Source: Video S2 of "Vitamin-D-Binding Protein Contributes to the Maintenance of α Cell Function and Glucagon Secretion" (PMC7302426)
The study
The authors ask what vitamin-D-binding protein (DBP), which is highly expressed in pancreatic α cells, does in islet cells. They compare islets isolated from mice lacking DBP in the whole body (DBP−/−) with islets from DBP+/+ mice.

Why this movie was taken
To record calcium in many cells of one islet at once. A single cropped, isolated DBP−/− islet is loaded with the calcium dye Fura2 and imaged on a spinning disk microscope (10x air objective) in 0.5 mM glucose, after which 0.5 µM epinephrine is applied. Both conditions are used to identify α cells. Greyscale, one panel. Traces in the paper use the 340/385 ratio, which rises with calcium; whether the movie shows this ratio or one wavelength is not stated. Playback is 40 frames per second; the real frame interval, the time of epinephrine addition and the scale are not given.

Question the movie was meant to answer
How does calcium behave in cells of this islet in low glucose, and does it change when epinephrine is added?

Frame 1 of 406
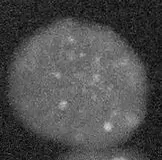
A mouse islet is a ball of endocrine cells: mostly insulin-secreting β cells, with fewer glucagon-secreting α cells, concentrated toward the surface in mice, and some δ cells. In 0.5 mM glucose, β cells make little ATP, so their K-ATP channels stay open, the membrane is hyperpolarized and calcium should be low. α cells normally do the opposite: they fire action potentials, and calcium entering through voltage-gated channels drives glucagon release. Epinephrine should push α cells further, mainly through β-adrenergic receptors and cAMP, with α1 receptors adding calcium release from stores, while α2 receptors restrain β cells. This islet probably lacks DBP, a vitamin D carrier that also binds actin monomers, so the test is whether its α cells still show both behaviours.

At the start, most of the islet gives an even, low Fura2 signal, as expected if the β-cell majority is silent. A few scattered, roughly cell-sized spots stand out, the strongest near the lower margin, with others deeper in. These may be α cells caught with raised calcium, but one frame cannot separate that from heavy dye loading or damaged cells; only spots that rise and fall will count as active. A neighbouring islet or fragment lies just below.

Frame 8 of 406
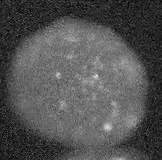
Individual cells now change their Fura2 signal independently, which fits scattered α cells firing on their own schedules in low glucose. A spot near the islet's centre becomes sharper and brighter and is still raised, and a small cell a little above the strongest spot emerges, while the group between them is already raised and stays so. Meanwhile a cell in the lower left dims steadily, and small spots in the upper half fade. A cell left of centre holds a high signal throughout. Opposite changes side by side argue against bleaching or a general change in dye signal, though a slight focus shift could contribute.

If the signal tracks calcium, the rises probably reflect bursts of action potentials opening voltage-gated channels, and the falls pumps clearing calcium between them. Release from the endoplasmic reticulum is an alternative, since other mouse α cells keep oscillating when L-type channels are blocked [PMC11033163]. β cells, coupled by gap junctions, would tend to move together; most of the islet instead shows no cell-by-cell activity, as expected of silent β cells. The strong spot near the lower margin barely changes, so it may be a cell with sustained calcium or simply a heavily loaded or damaged one. Nothing resembles a coordinated epinephrine response.

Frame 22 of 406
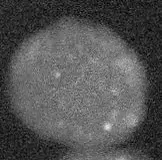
The activity of several interior and upper cells winds down over this interval, leaving the islet quieter but not silent. The central cell that had brightened fades and is lost in the background by the end, so its rise was a transient. A cell in the lower left and one near the upper edge also dim. One small spot in the upper half appears briefly around frame 16 and is gone a few frames later, its second brief pulse since the start. The small cell above the lower group also peaks and falls.

Other cells hold their calcium. The cell left of centre stays high throughout, and the group above the strong spot, the strong spot itself and a patch at the right margin keep their signal. Cells that fall and cells that stay raised lie at similar depths in the image, so a focus shift is a weak explanation for the declines.

If these are α cells, each fall probably means that firing paused and pumps in the plasma membrane and ER cleared the calcium. The strong spot's constancy still leaves it unproven as an active cell. There is no sign yet of an epinephrine response.

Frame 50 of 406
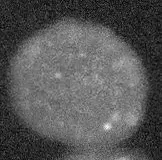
Some cells now fire in brief, repeated pulses while others hold a steady rise, so the islet contains at least two styles of calcium activity. A small cell above the lower group pulses near frames 26, 37 and 47, about every ten frames, and falls to background in between. A spot in the upper half does the same more slowly, near 34 and 49, continuing the pulses seen near 1 and 15. Such fairly regular timing suggests that each cell has its own pacemaker: calcium probably enters, or is released from stores, in each pulse and is pumped out before the next.

By contrast, the cell left of centre stays high throughout. The group above the strong spot was already raised, and part of it brightens further from about frame 32 and stays up. Its neighbours, the strong spot and the lower right patch, hold nearly steady, so focus is a weak explanation.

Near the centre, a weak patch brightens and fades, and two cells to its right begin to build signal from about 40. The pulsing cells do not keep time with one another, so they appear to act independently. The surrounding majority shows no activity of its own, consistent with silent β cells, and no islet-wide response suggests that epinephrine has arrived.

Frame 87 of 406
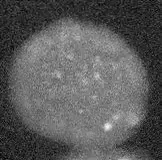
More cells in the islet's interior become active, each on its own schedule, as expected if α cells fire independently in low glucose. Right of centre, a cell that was weak at first gains Fura2 signal and holds it to the end, with a weaker one just above it. Their slower build-up may reflect repeated firing, with calcium entering faster than pumps clear it. The cell left of centre has stayed high since the start.

Others keep pulsing. The small cell above the lower group peaks near frames 55, 63, 71 and 82, falling close to background between pulses, while the spot in the upper half returns near 69 and vanishes before 81. Pulses spaced so evenly are hard to explain by focus or noise. The lower group stays raised until about frame 75; then its upper part falls almost to background while its lower part holds, so the group contains at least two cells with separate timing. The strong spot beside it holds steady.

Two small spots below the centre stand out at the end and need confirming. Activity is more widespread, but without a common onset it cannot be credited to epinephrine; the presumed β-cell background shows no activity of its own.

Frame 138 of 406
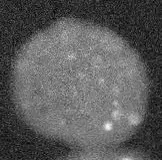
Activity passes from one set of cells to another rather than building across the islet. The right-of-centre cell loses its Fura2 signal by frame 95, so its rise was a limited bout, not the sustained build-up I suggested; a neighbour below it stays weakly raised. The cell left of centre, high since frame 1, switches off between about 105 and 113, ending the longest rise so far. The two tentative spots below the centre also fade, one early and one more slowly.

Meanwhile the group above the strong spot recovers, clearly raised by frame 113 and still raised at the end, and the small cell just above it keeps pulsing, roughly every seven to thirteen frames. One spot in the upper half stays raised, and beside it the slower pulsing cell peaks near 90 and 114. If these are α cells, bouts of calcium entry or store release end when firing pauses and pumps clear the calcium.

Slight focus drift could contribute to the faint interior changes, but the strong spot stays nearly constant as its neighbours vary. The quiet background and staggered timing fit continued low-glucose activity, with no recognisable epinephrine response.

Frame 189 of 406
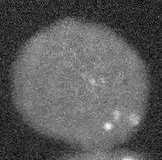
The recurrent bouts continue, then several cells fall silent within a few frames of each other. The group above the strong spot loses much of its Fura2 signal near frame 147, recovers in part soon after and is fully raised again from about 181. The small cell above it pulses at about 144, 151 and 159 and then stays raised, but is gone by 181. A weaker cell above that one falls at about the same time, the upper-half spot that had long been raised is lost by 189, and the slow pulsing cell beside it gives its last pulse near 176.

These losses cluster between about 176 and 189, although the cells are not all neighbours. A shared influence, such as a paracrine signal, is possible, but chance or slight defocus could also align them. The lower group recovers over the same frames, so the change is not uniform.

Near the centre, one cell stands out at 172, weakens at 181 and returns more strongly at 189, while the cell to its right keeps a weak, steady signal. If these are α cells, repeated calcium entry or store release and clearance remain the likely cause. Some could be δ cells, which firing in low glucose alone does not exclude. Nothing suggests that epinephrine has arrived.

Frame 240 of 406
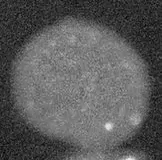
Activity ends in the interior and in the lower group, while a few cells near the islet's upper edge become faintly active. The central cell falls silent by frame 197 just as a neighbour above and to its right lights up, peaks near 206 and is gone by 223, so these adjacent cells fire in turn. The weak cell to the right of the centre, raised for well over 150 frames, also falls silent by 223. The group above the strong spot dips at 197, recovers at 206, and is lost by 231. The small cell above it pulses near 193, 210, 220 and 233 and is gone by 240, the end of its long series of pulses.

If these are α cells, each bout probably ended when firing paused and pumps cleared the calcium. From about 206 to 215, two weak patches near the upper edge appear and persist, with another toward the upper right. A slight focus shift could help exchange visible cells, as the lower right patch also softens, but the strong spot holds. The upper patches could be an early epinephrine effect, but they are too faint and few to call one.

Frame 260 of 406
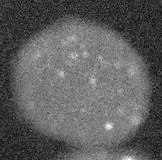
Several separate cells switch on almost together, the first change in this movie that looks like a response to a shared stimulus. The islet stays quiet to frame 253, with only weak patches near its upper and right edges, the right one strengthening from about 246, and one brief pulse in the upper half. By 257 a cell left of centre and one near the centre begin to rise. By 260 both are clear, and others have joined in the upper half and toward the upper left margin. Several of them, including the left-of-centre cell and the upper-half pair, had been active early in the movie and silent since.

These cells are not all neighbours, so a signal arriving from the bath explains the timing better than spread from cell to cell. Epinephrine is a likely candidate: in other mouse α cells adrenaline raises cAMP [PMC6560012], which probably boosts calcium entry, and stores may release calcium too. The majority shows no individual activity, which fits silent β cells.

A focus shift is less likely, since cells already known to be in view come back while the strong spot and the islet's edge hold. The faint upper-edge patches preceded this onset without growing, so they were probably not an early epinephrine effect. Persistence will be the test.

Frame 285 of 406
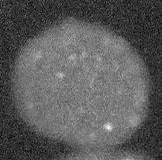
The shared onset develops into a response that several cells sustain and others give only in pulses, so it passes the persistence test in part. The cell left of centre, a pair in the upper half and a cell near the upper left margin keep a raised Fura2 signal through frame 281, longer than many earlier bouts, though all are weaker by 285. More cells join toward the right by 268, and the one in the upper right stays visible until 281.

Others cycle: the central cell is lost by 264, returns at 273 and is gone again by 277, while the group above the strong spot reappears clearly only at 268. If epinephrine is acting, cAMP probably prolongs calcium entry in some α cells, while others still repolarize and clear calcium between bursts. The weakening by 285 could reflect slowing firing, receptor desensitization or slight defocus, although the strong spot holds. The silent majority still fits inactive β cells; without a marked addition time, epinephrine remains likely, not proven.

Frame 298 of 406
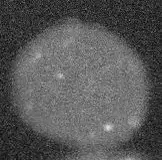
The shared response contracts to a few cells, as several of those that rose together return to baseline. One of the pair in the upper half is lost by 298 and the other weakens without quite disappearing, as does a cell to their right. The cell left of centre softens around 289 to 294, then holds at about three quarters of its peak. The upper left margin cell wavers but is still raised at the end. A cell on the right appears only at 287 to 289.

If these are α cells responding to epinephrine, the early common rise may combine store release with boosted calcium entry. Its decline would then mean that stores emptied, receptors desensitized or firing slowed, while a few cells kept enough calcium entry to balance the pumps. The left-of-centre cell shows that duration alone cannot identify epinephrine, because it held an equally high signal for the first hundred frames of the movie.

The whole islet and the neighbouring islet also dim slightly together, with the strong spot following by a few per cent, so an optical change or a change in the bath could add to the losses. Chance overlap of spontaneous bouts remains possible.

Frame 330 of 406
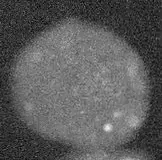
Activity becomes staggered again as new bouts begin beside the last of the shared rise. The group above the strong spot, silent at frame 298, regains its Fura2 signal by 303 and stays raised to 330. Meanwhile the left-of-centre cell wavers, recovers slightly around 314 to 319 and falls into background by 330, about seventy frames after it switched on. The upper left margin cell declines but is still weakly raised. One upper-half cell swells at about 309 to 314 and then weakens, and the right-margin patch strengthens toward the end.

If these are α cells, the lower group probably resumed calcium entry or store release as firing slowed elsewhere. Epinephrine may be present, with cAMP favouring further bouts, but the pattern now resembles the earlier low-glucose activity, which weakens the case for a strong, lasting response. Opposite changes in the lower group and the left-of-centre cell again argue that focus is not the main cause. The presumed β-cell majority stays flat.

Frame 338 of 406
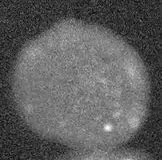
New activity begins on the right side of the islet, so the quiet spell is ending. Two cells near and right of the centre rise between about 330 and 334 and are still raised at 338, the left one more weakly. They are dim, but both had been active early in the movie and had been silent for a hundred frames or more, which makes noise an unlikely explanation. The right-margin patch continues to strengthen, and a cell toward the upper right shows only briefly at 331 to 333. The group above the strong spot remains clearly above background.

The upper left margin cell from the earlier shared rise drops close to background at 338, although a diffuse patch beside it remains and may lie partly out of focus. One set of cells is therefore handing over to another. If these are α cells, calcium entry or store release is probably restarting in them.

The whole islet and its neighbour also begin to brighten slightly together. That could be optical or follow a change in the bath. It is much too small and even to look like β-cell activation.

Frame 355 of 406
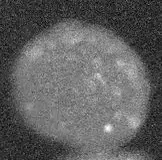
More presumed α cells become active together, in a second clustering of rises that is looser than the one near frame 260. The cells near the centre persist, although the left one later fades, and a cell just above and to its right rises from 341, sharpens by 347 and stays raised to 355, joined to the weaker cell already active beside it. From 344 to 347, a patch near the upper edge appears and persists, the upper left margin strengthens, and a second spot beside the right-margin patch rises, dips at 352 and returns. Another interior cell emerges faintly at 352.

A common stimulus such as epinephrine could recruit these separated cells, probably by raising cAMP. But this second cluster makes the frame 260 rise less distinctive as the moment of addition, and overlapping spontaneous bouts remain possible. The cells carrying it are mostly not those that led the earlier rise: the left-of-centre cell and the upper-half pair stay low or weak. The lower group stays raised, with only a brief dip near 352.

The whole islet and its neighbour keep brightening slightly together. The strong spot follows, so this slow drift may be optical or follow a bath change and cannot be read as β-cell calcium.

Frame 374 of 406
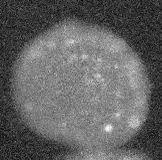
The second cluster of activity lasts and gains members, so more presumed α cells are active together than during the lull near frame 330. The cell near the centre and the one beside it stay raised throughout, a cell in the upper half appears between about 358 and 365 and holds to 374, and further weak patches join near the upper edge. The upper-half cell is the one that gave slow pulses early in the movie; its signal is now sustained. The lower group stays distinct.

Sustained signal suggests that calcium entry or store release is keeping pace with the pumps, as epinephrine could achieve by raising cAMP. The response is still uneven: the spot beside the right-margin patch flickers and fades, and the upper left margin cell softens.

Staggered recruitment argues against one abrupt store release shared by all cells, but overlapping spontaneous bouts remain possible. The islet as a whole is a few per cent brighter by the end, as is its neighbour. This even drift, shared by both islets, does not show that the presumed β cells have become active.

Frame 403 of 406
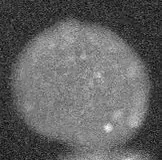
The second cluster of activity thins near the movie's end, but a few presumed α cells keep their calcium raised. The cell near the centre and its neighbour remain above background to frame 403. The upper-half cell holds until about 398 before weakening, and the one next to it becomes active again from about 379. In these cells, calcium entry probably still balances the pumps. Elsewhere, the upper-edge and upper left margin patches fade, and a small upper-right cell is lost by 379. Another cell toward the right margin shows clearly only at 393, a brief pulse at most. The lower group stays raised to about 398 and then weakens, although the strong spot holds.

Over the whole movie, scattered cells fire in bouts or regular pulses above a majority with no individual activity, presumably silent β cells. The rise near frame 260 and the slower one after about 330 are the two candidates for an epinephrine response; both were partial and neither swept the whole islet. Whether losing DBP blunts that response cannot be judged from this islet alone without the addition time.

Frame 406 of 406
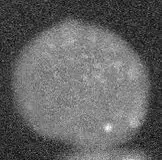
The last sustained activity gives way as the movie closes. The lower group, which began to weaken at about frame 399, keeps falling and is near background by 406, while the cell near the centre holds through about 405 and then weakens and its neighbour is little changed. A cell above them is also lost. My last note presented some of these cells as balancing entry against clearance, but that balance was temporary too. A small cell between the centre and the right margin appears at 405 and is still faintly visible at 406, too briefly to count as a new bout.

If these are α cells, firing probably paused and pumps cleared the calcium. The lower group's decline over several frames fits clearance better than a sudden jump in focus, and the strong spot nevertheless holds. That spot never clearly cycled, so it remains unproven as an active cell. The presumed β-cell majority shows no activity of its own, and no lasting, islet-wide epinephrine response is visible at the end.

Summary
In low glucose, β cells should be silent because open K-ATP channels hyperpolarize them, whereas α cells should fire and admit calcium through voltage-gated channels, with release from the ER as another source [PMC11033163]. The movie fits this division: most of the islet shows no individual activity while scattered, presumed α cells rise and fall. From frame 1 to about 250 they act mostly independently and in different styles. One cell left of centre stays high to about 105, then switches off. A small cell above the strongest spot pulses about every ten frames, and one in the upper half about every twenty. Several stop near 176–189, the lower group is lost by 231, and the islet is quiet by 240–253.

At frames 257–260 several separated cells, many of them active earlier, rise together, as a bath stimulus such as epinephrine could cause. Most weaken by 298. A looser cluster, largely of other cells, begins at about 330–347, gains members to 374, then thins. The whole islet, its neighbour and the strong spot also dim slightly around 275–300, and both islets brighten again after about 325. That shared drift may be optical or follow a bath change, and does not show β-cell activation.

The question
The movie answers partly. In low glucose, a minority of cells show calcium bouts or regular pulses that wind down by about 250. Activity changes at 257–260 and again from about 330, but neither rise is islet-wide or lasting. The companion movie, probably the DBP+/+ islet, has the same sequence: early activity, a lull, a clustered rise from about 235–250, a decline to about 310 and a second rise from about 330–350. That makes timed changes in the bath more likely than chance for both rises, but does not say which one is epinephrine. Without the addition time, frame interval and cell markers, neither response size nor any effect of losing DBP can be judged from one islet each. Absolute calcium cannot be read. In another movie of the study, raising glucose to 17 mM brightens the entire islet strongly, so the displayed signal can report β-cell calcium, and its absence here supports silent β cells.

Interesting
1. At least two cells pulse with fairly regular but different periods, without keeping time with each other, while others hold long plateaus. Each may have its own pacemaker, electrical or ER-based. Fair confidence in the pulses, low in the cause. Test: membrane-potential and calcium recording with L-type and ryanodine-receptor blockers, then glucagon and somatostatin staining of the same cells.

2. The two clustered rises recruit largely different cells. The left-of-centre cell and an upper-half pair lead the first; cells near the centre and upper edge lead the second; the lower group only pulses during the first. They may be responses to different bath changes, or the cells may differ in type or adrenergic receptors. Low confidence. Test: logged additions with receptor blockers and a no-epinephrine control.

3. The strong lower spot stays bright throughout. It could be a cell with sustained calcium, a damaged cell or trapped dye. Its near-constancy is clear; its cause is not. Test: calibrated ratios, calcium removal and a viability dye.

